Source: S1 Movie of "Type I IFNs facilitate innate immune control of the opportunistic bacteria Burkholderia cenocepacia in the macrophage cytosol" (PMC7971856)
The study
The authors infect mouse and human macrophages with the opportunistic, Gram-negative bacterium B. cenocepacia (Bc), which can escape the phagosome into the cytosol, and test what type I interferon signalling and interferon-regulated genes do during infection.

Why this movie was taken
It tests Rnf31, which encodes HOIP, a core member of the linear ubiquitin chain assembly complex (LUBAC). After a title card, two panels show RAW264.7 mouse macrophages: WT (left) and CRISPR-edited Rnf31+/- (right). Both were infected with dsRed-expressing Bc (MOI 1); antibiotics were applied from 1 to 3 h to kill extracellular bacteria, then removed. Red is dsRed (bacteria); blue is the nuclear stain (Hoechst 33342). Live high-content imaging, 20x objective, one image every 30 min from 3 h to 22.5 h after infection. The red number at lower right appears to be an image count (40 at the end), not hours. No scale bar.

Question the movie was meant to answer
Does the amount of bacteria over time differ between WT and Rnf31+/- macrophages, and if so, when?

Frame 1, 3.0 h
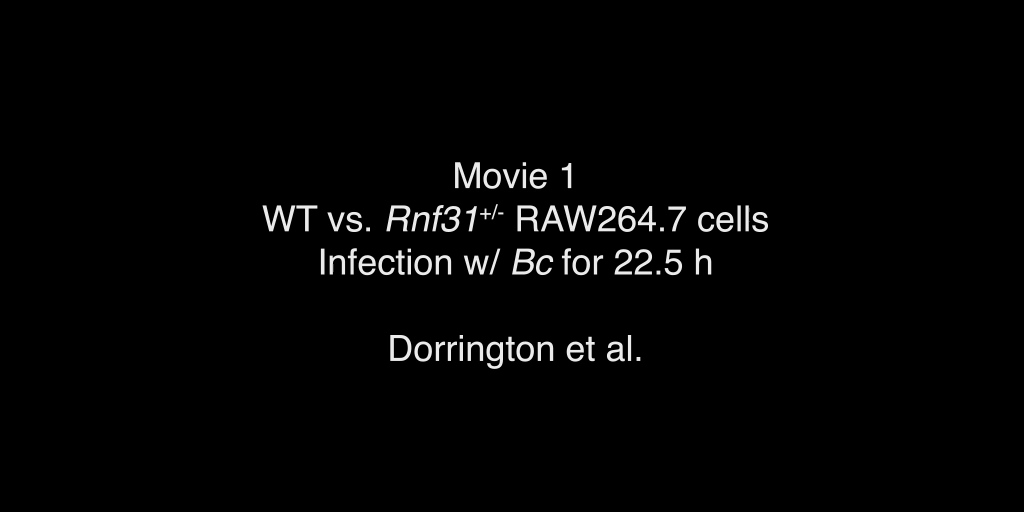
RAW264.7 macrophages engulf B. cenocepacia into phagosomes, which would normally acidify and fuse with lysosomes. This bacterium can stall that process and escape into the cytosol, where the macrophage needs a second line of defence. In other infections, notably cytosolic Salmonella, HOIP (encoded by Rnf31) is the catalytic subunit of LUBAC and builds linear ubiquitin chains on the bacterial coat. These chains recruit autophagy receptors and NEMO, linking capture of the bacterium to NF-κB signalling. LUBAC also restrains TNF-induced cell death, so losing it could alter bacterial numbers either by weakening restriction or by killing the host cell.

The experiment compares WT cells with Rnf31+/- cells, which retain one intact allele and so probably have reduced rather than absent HOIP. dsRed reports bacterial load and Hoechst marks host nuclei. Because antibiotics killed extracellular bacteria and were then removed, early dsRed should come mainly from internalised bacteria, while later growth could also occur outside dying cells.

This frame is only the title card naming the two genotypes and the infection, so it shows no cells or bacteria. The state of infection at 3 h, including whether both genotypes start with equal loads, cannot be judged yet.

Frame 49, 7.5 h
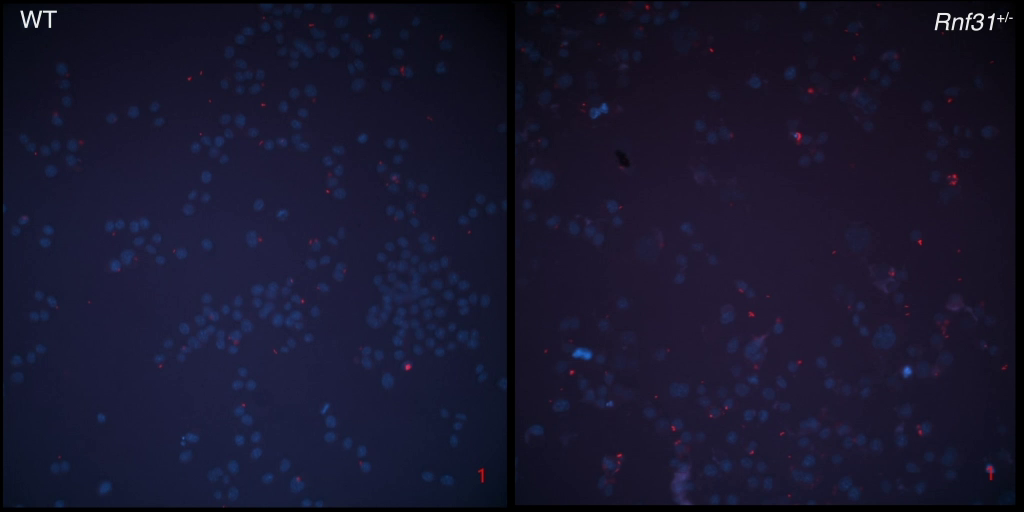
The macrophages of both genotypes hold a light bacterial load at the start of the time course: the counter reads 1, so this is the first image, about 3 h after infection rather than 7.5 h. dsRed bacteria appear as scattered specks, many beside nuclei, as expected if antibiotics left mainly internalised bacteria, and most cells have none nearby, consistent with an MOI of 1. Whether these bacteria sit in phagosomes or cytosol cannot be resolved.

The Rnf31+/- field already has somewhat more and brighter dsRed foci, some clustered. Lower HOIP could have weakened early restriction, but uneven uptake or this panel's higher background could also explain it, so later growth must be judged against each panel's own start.

WT nuclei are mostly even and dim, whereas several Rnf31+/- nuclei are intensely Hoechst-bright, meaning condensed chromatin from death or mitosis. Some are also enlarged or clumped, possibly a trait of the edited line. One image cannot show that infection caused either.

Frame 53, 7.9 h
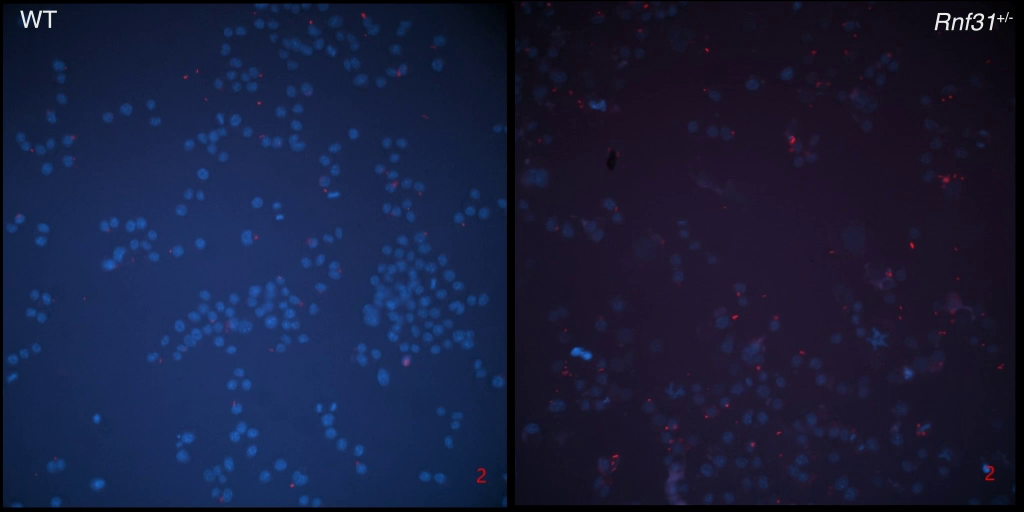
Macrophages of both genotypes are still cycling at about 3.5 h after infection (image 2). In WT, the Hoechst-dense bar among the lower cells, a metaphase plate seen edge-on, has separated into two parallel chromosome masses, and a second condensed nucleus above the central group has also split into a pair, so both cells passed through anaphase within 30 min. In Rnf31+/-, an enlarged round nucleus toward the right of the field has condensed into a four-armed star, and a smaller branched figure has formed among the lower cells. These look like multipolar metaphases, in which more than two spindle poles pull on the chromosomes; in other cell lines polyploidy and centrosome errors cause them (PMC6721694). The enlarged nuclei in this line may therefore be polyploid. The very bright clump in the same panel has not changed and could be a dying cell.

Bacterial load has not risen in either genotype. WT dsRed specks remain sparse and mostly beside the same cells, while Rnf31+/- cells still carry about 2.5 times the WT dsRed area, with one compact cluster now looser, probably from bacterial or host-cell movement. Half an hour is probably too short for intracellular growth to show. The WT panel's overall Hoechst brightening, background included, reflects staining or display.

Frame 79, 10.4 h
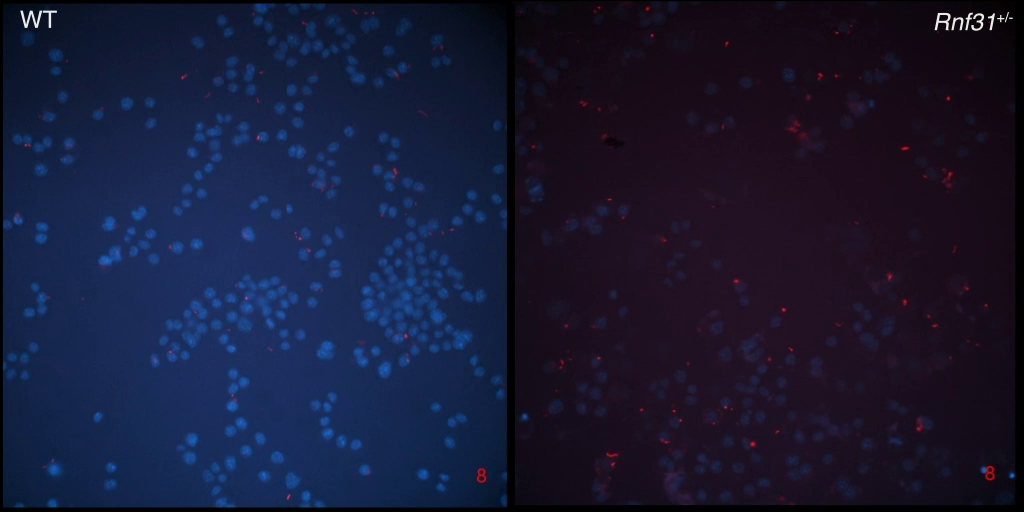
WT macrophages keep proliferating while holding bacterial load low, now at about 6.5 h after infection (image 8). Several WT cells formed metaphase plates and split into daughter nuclei over these 3 h, including cells within the crowded colonies, so low-level infection of the culture has not stopped division. WT dsRed stays sparse, although its area has risen about 1.4-fold.

Rnf31+/- cells also pass through mitosis, but not always cleanly. The four-armed star split by image 5 into four chromosome masses, which then relaxed into two lobed pairs, as expected after a multipolar anaphase. An enlarged nucleus at the left edge became patchy and partly condensed from image 7, which could be mitosis or early death.

Bacteria in Rnf31+/- cells have probably begun to multiply: dsRed area has risen about 1.7-fold with more countable foci, so the excess over WT is now nearly threefold. Much of this came in the last half hour, when foci also looked sharper, so focus could contribute.

The persistent Hoechst-bright clump in Rnf31+/- dimmed sharply at image 6 and was gone by image 8 without visible daughters. It was probably an already dead cell breaking down or detaching, so it says little about infection-induced death.

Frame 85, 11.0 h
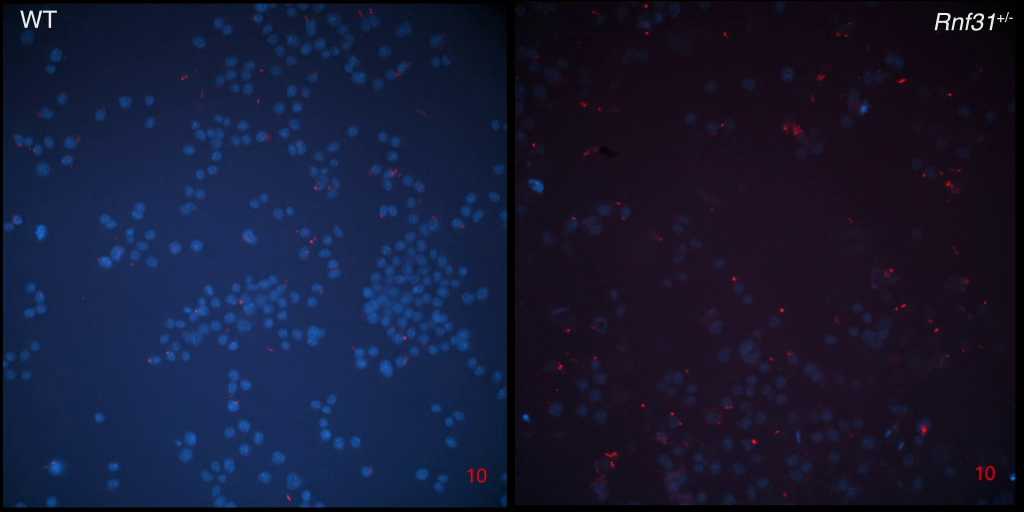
Rnf31+/- macrophages keep dividing at about 7.5 h after infection (image 10). A thin, Hoechst-dense metaphase plate among the lower cells near the right has separated by image 10 into two parallel chromosome masses, so that cell reached anaphase. Another plate near the left side is present in both images 9 and 10, and a ring-shaped condensed nucleus beside it is probably a metaphase seen end-on. Reduced HOIP has therefore not blocked mitosis in these cells. The products of the multipolar division have fared differently: by image 9 their lobed nuclei drew back together into one multilobed group, probably because the cell failed to split and stayed as one giant cell. Two other nuclei are compact and Hoechst-bright without a clear plate. The one at the left edge was enlarged before it collapsed, which favours death, but mitosis is still possible.

Bacterial load rises slightly in both genotypes over this hour, by about a sixth in Rnf31+/- and an eighth in WT, so the threefold gap barely changes. In Rnf31+/- one diffuse patch has drawn into a tight cluster, more likely repositioning of bacteria or host cell than growth. WT foci remain sparse and have mostly shifted alongside their cells.

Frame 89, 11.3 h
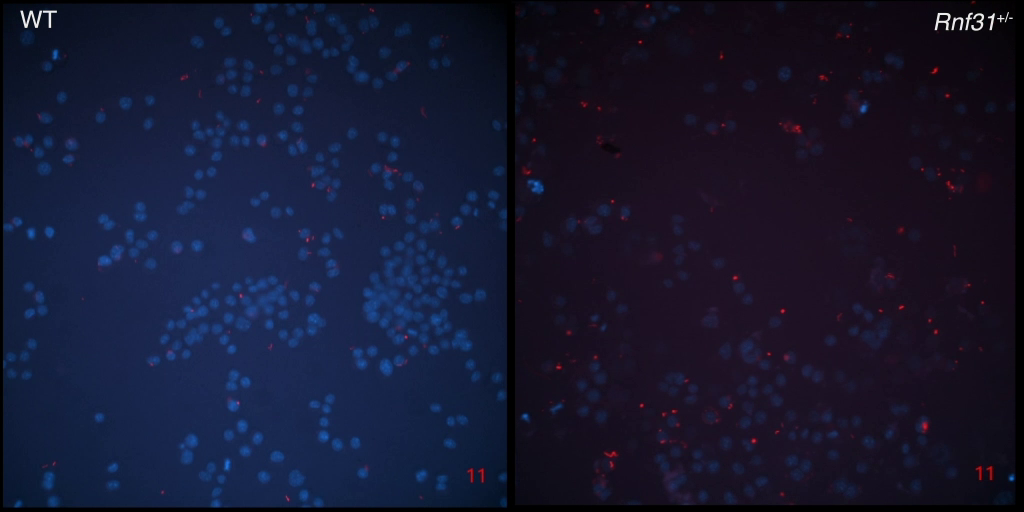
WT macrophages complete another division and begin new ones at about 8 h after infection (image 11). The Hoechst-bright nucleus near the left edge has been replaced by two smaller neighbours, probably its daughters, and new bar-shaped plates have formed in one cell at the upper left and another near the lower edge. At the lower left, the bright, hazy nucleus beside the dsRed rods is now an in-focus, elongated, two-lobed nucleus just below them. That cell had probably rounded up out of focus and has either divided or settled back down, so it has not been lost.

Rnf31+/- cells complete divisions too. The plate near the left side has given way to two separate nuclei, the ring-shaped nucleus beside it has become two compact daughter masses, and a new plate has formed at the lower left. Two compact bright nuclei persist without dividing, making death somewhat more likely, but not proven.

Bacteria now gain on the host faster in Rnf31+/- cells: their dsRed area rises by about a fifth in this half hour, mostly as additional or sharper foci, while WT area is flat. The gap reaches almost fourfold. Bacteria moving into focus could produce part of one step, so accelerated growth is likely rather than shown.

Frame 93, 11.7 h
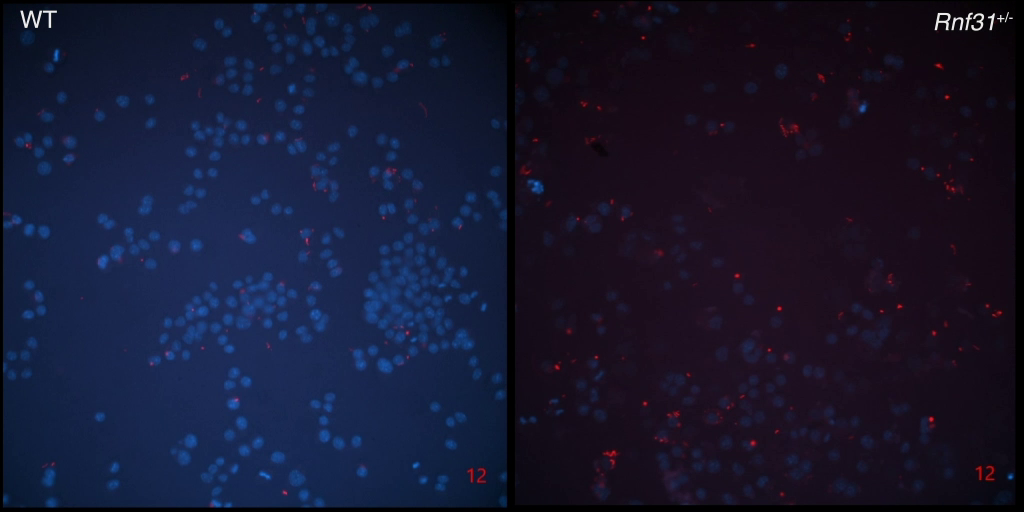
Rnf31+/- macrophages now show where their bacteria are probably growing, at about 8.5 h after infection (image 12). Among the lower cells, paired dsRed foci beside one nucleus have become a cluster of several, and more small foci lie around a neighbouring cell that already carried diffuse dsRed. Short rods also stand out in the upper cluster and near the right edge. Replication inside already infected cells would give this clustered pattern and would explain the steady climb in dsRed over the past few hours, although a previously hazy focus has sharpened, so some bacteria may simply have come into focus. Total Rnf31+/- dsRed rises by about an eighth in this step.

WT dsRed stays sparse, but it rises at least as much in proportion, so the gap does not widen here. WT cells keep cycling: paired condensed masses beside the large colony are probably separating chromosomes, while the upper-left plate persists. In Rnf31+/-, the lower-left plate has separated into two parallel chromosome masses and a compact nucleus beside it has become two, so divisions continue in that field as well. Two other compact bright nuclei, at the left edge and in the upper field, persist unchanged.

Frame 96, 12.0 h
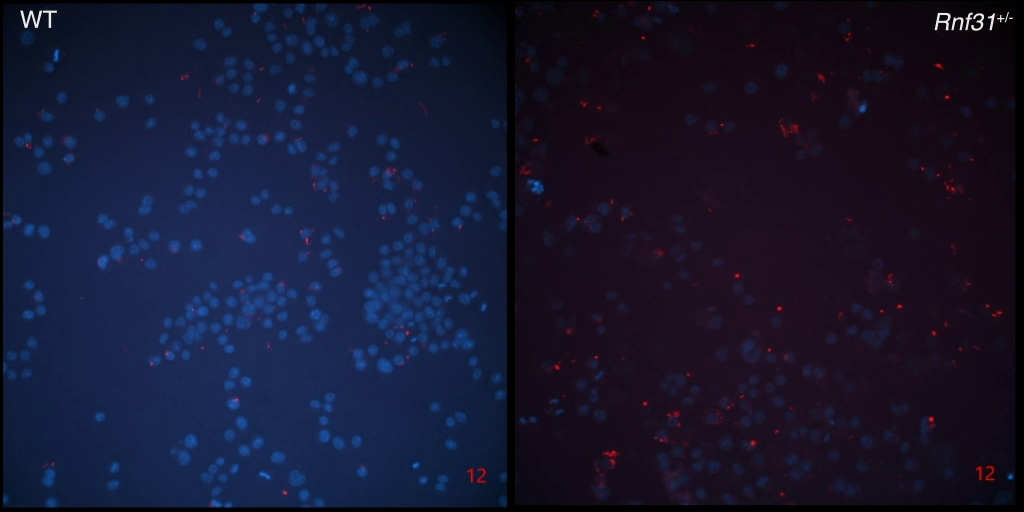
Neither WT nor Rnf31+/- macrophages have moved on, because the counter still reads 12 and this is the same image, about 8.5 h after infection, held on screen. Every nucleus, mitotic plate and dsRed focus keeps its place and brightness in both genotypes. The stillness therefore says nothing about stalled bacterial growth, arrested mitosis or stable host survival.

The possible local growth in Rnf31+/- cells is neither supported nor weakened. The same clustered foci among the lower cells remain compatible with early intracellular replication or with bacteria coming into focus, and WT cells still show sparse dsRed. Image 13, half an hour later in the infection, is still the first real test of whether those clusters persist and enlarge.

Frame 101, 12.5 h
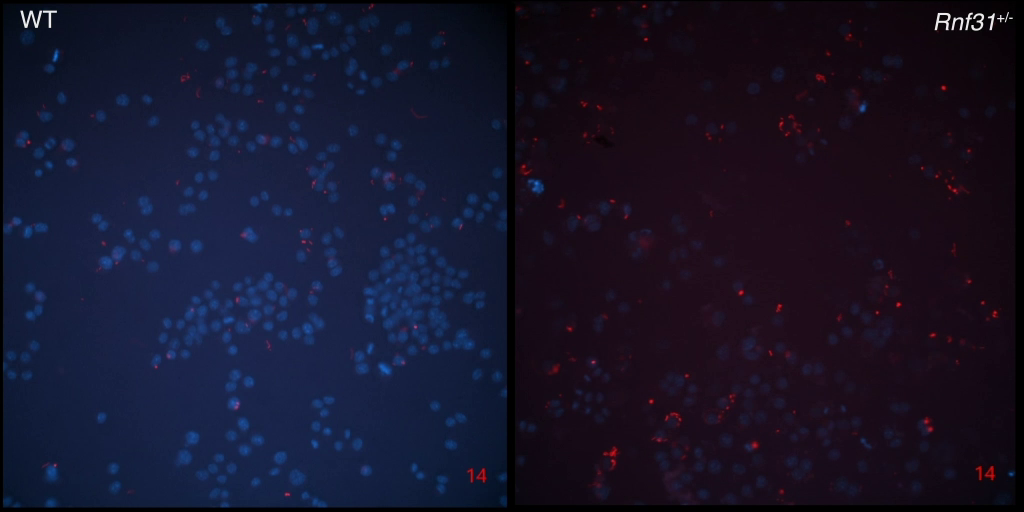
Rnf31+/- macrophages probably now harbour replicating bacteria, at about 9.5 h after infection (image 14). The clusters suspected at image 12 have persisted. Among the lower cells, dsRed foci now ring one nucleus, as expected for bacteria multiplying in the surrounding cytoplasm, though phagosomes and cytosol cannot be told apart. The upper cluster has opened into a ring of separate foci, and a cell near the right edge has gone from one main focus to a small group. With these gains at several already infected cells and little change in background, focus alone is a weaker explanation, but the increase is still modest.

WT dsRed remains sparse, with one nucleus gaining a second adjacent focus by image 13. WT cells keep dividing: two pairs of compact daughter chromosome masses appeared below the central group in image 13 and then dimmed as their chromatin relaxed, while new condensed nuclei appeared in and beside the large colony. The upper-left "plate" has lasted at least 1.5 h, so it may be delayed mitosis or a dying cell.

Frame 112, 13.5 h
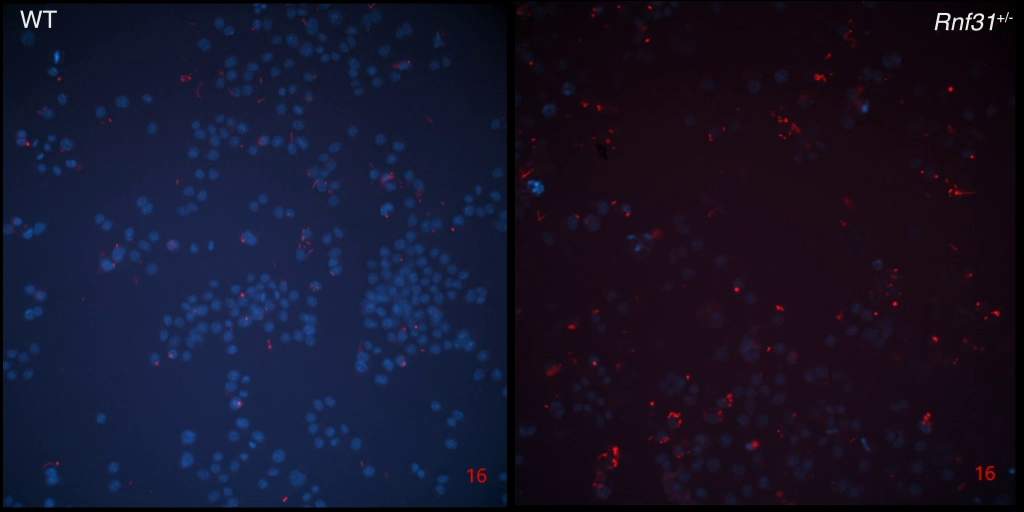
Bacteria are probably multiplying slowly in infected cells of both genotypes by about 10.5 h after infection (image 16), but without a clear burst. In Rnf31+/- cells, a group of small foci has appeared beside a nucleus toward the right of the field, consistent with intracellular replication. Elsewhere, the upper ring of bacteria has loosened and the one around a lower nucleus has become more compact, which indicates redistribution rather than growth. WT load remains lower, though one cell between the two colonies has gained several rods, so WT restriction is not absolute.

One Rnf31+/- cell with hazy dsRed now has a brighter, apparently multipart nucleus beside the bacteria, from image 15 onward. That may be infection-associated death, but mitosis or refocusing is also possible.

Beside the large WT colony, a bright plate split into two masses by image 15, which then dimmed as the chromatin relaxed, completing a division. The upper-left WT "plate" has now lasted about 2.5 h, so arrest or death is more likely than normal metaphase.

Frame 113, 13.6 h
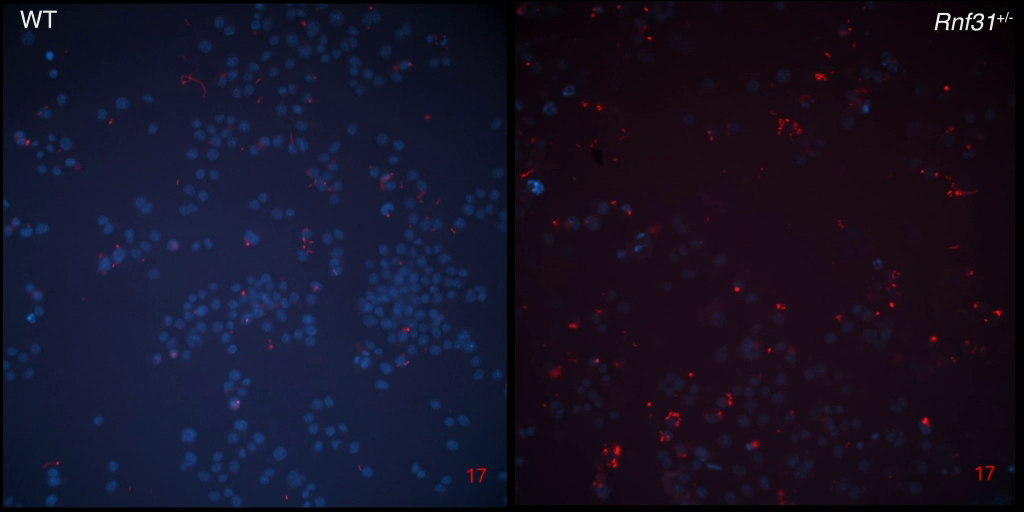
Bacterial load rises by about an eighth in Rnf31+/- cells by about 11 h after infection (image 17) and stays flat in WT, so the gap is again nearly fourfold, close to its widest so far. Bacteria in the upper cluster and beside the lower nuclei stand out as separate foci, but these clusters were already present, so part of the gain could be rearrangement or focus. WT bacteria remain sparse. A curved dsRed strand near the top looks longer and more continuous, possibly a chain or filamentous bacterium. In a few infected WT cells, dsRed is hazier over the nucleus, which could mean fluorescent protein released from lysing bacteria, but defocus and a redder background are equally plausible.

WT cells complete more divisions: paired condensed masses in the central colony and below it have dimmed as chromatin relaxed. The upper-left plate, held for at least 2.5 h, has rounded into a single compact mass without splitting, so that cell has probably left mitosis without separating its chromosomes, or is dying. Beside hazy dsRed at the large colony's edge, one WT nucleus has become brighter and multipart, either mitosis or death. In the Rnf31+/- multipart nucleus, bright crescents of chromatin sit inside paler nuclear outlines while the neighbouring dsRed has faded. Such caps fit chromatin collapse in a dying, multinucleate cell better than division.

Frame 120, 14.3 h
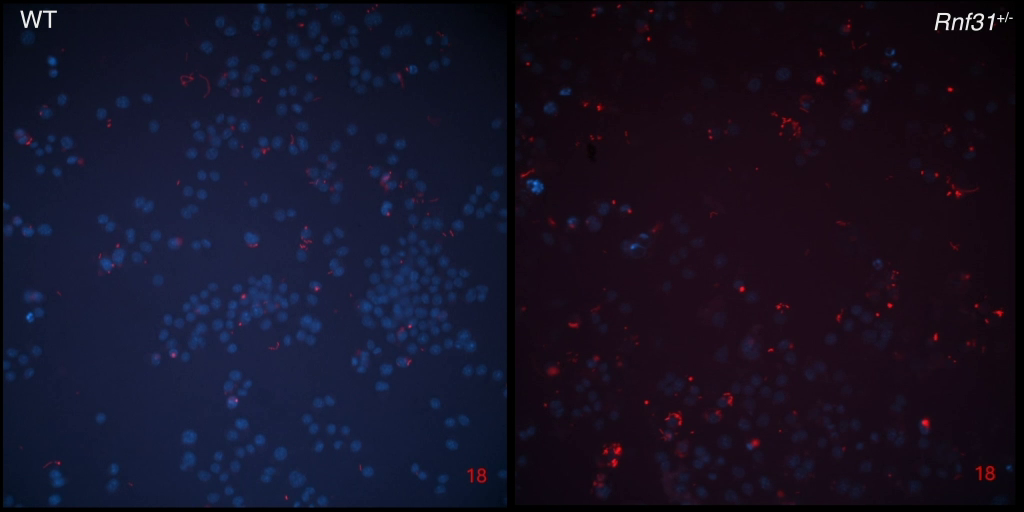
Rnf31+/- cells keep their heavier bacterial load at about 11.5 h after infection (image 18), still without a burst. Bacteria in one lower cell now form a more continuous arc around the nucleus, consistent with crowding in the surrounding cytoplasm. Among cells at the lower left, one compact focus has given way to several faint specks, which could be new bacteria or dispersal and refocusing of existing ones. WT dsRed is also rising from its low level, by a tenth to a quarter in this step, mostly at sites already infected: the rods beside the large colony and the curved strands near the top persist, with slight rearrangement.

At the upper right of the Rnf31+/- field, a two-lobed nucleus that had turned coarse in the previous image has become two small bodies, each with a bright, crescent-like cap of chromatin. The shape fits nuclear collapse in a dying cell better than division. In contrast, the thin plate near the lower edge has separated into two compact daughter masses, a completed anaphase. The multipart nucleus near hazy dsRed has not resolved into two matching daughters; its lower mass is brighter and the other dimmer, so chromatin collapse during death remains the better reading.

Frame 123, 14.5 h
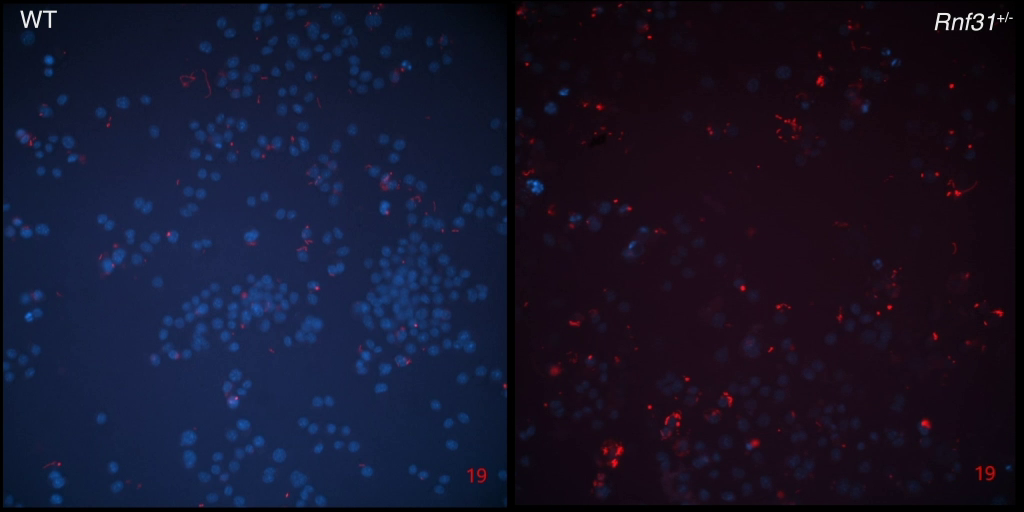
Bacterial load creeps upward in both genotypes at about 12 h after infection (image 19), by roughly a tenth in Rnf31+/- cells and slightly more in WT. That is what bacteria doubling every few hours would add in 30 min, so the absence of a burst does not mean growth has stopped. In Rnf31+/- the visible changes are mainly inside cells already infected: in those near the lower edge, separate foci merge into a denser, hazier mass, and the perinuclear arc beside them changes shape. Crowding by continued replication fits this, as few newly infected cells appear.

In WT cells, hazy dsRed beside one nucleus left of centre has become a compact bright focus, while sharp foci in and at the edge of the central colony have turned hazy. This two-way change favours bacteria moving through focus, weakening the case for dsRed released by lysis. Below that colony, a chain of rods with no nucleus beside it has shrunk to one short rod, probably by drifting or leaving focus rather than by killing.

The multipart Rnf31+/- nucleus persists, its lower mass now dimmer and more elongated, without clear daughters, so its fate is still unresolved.

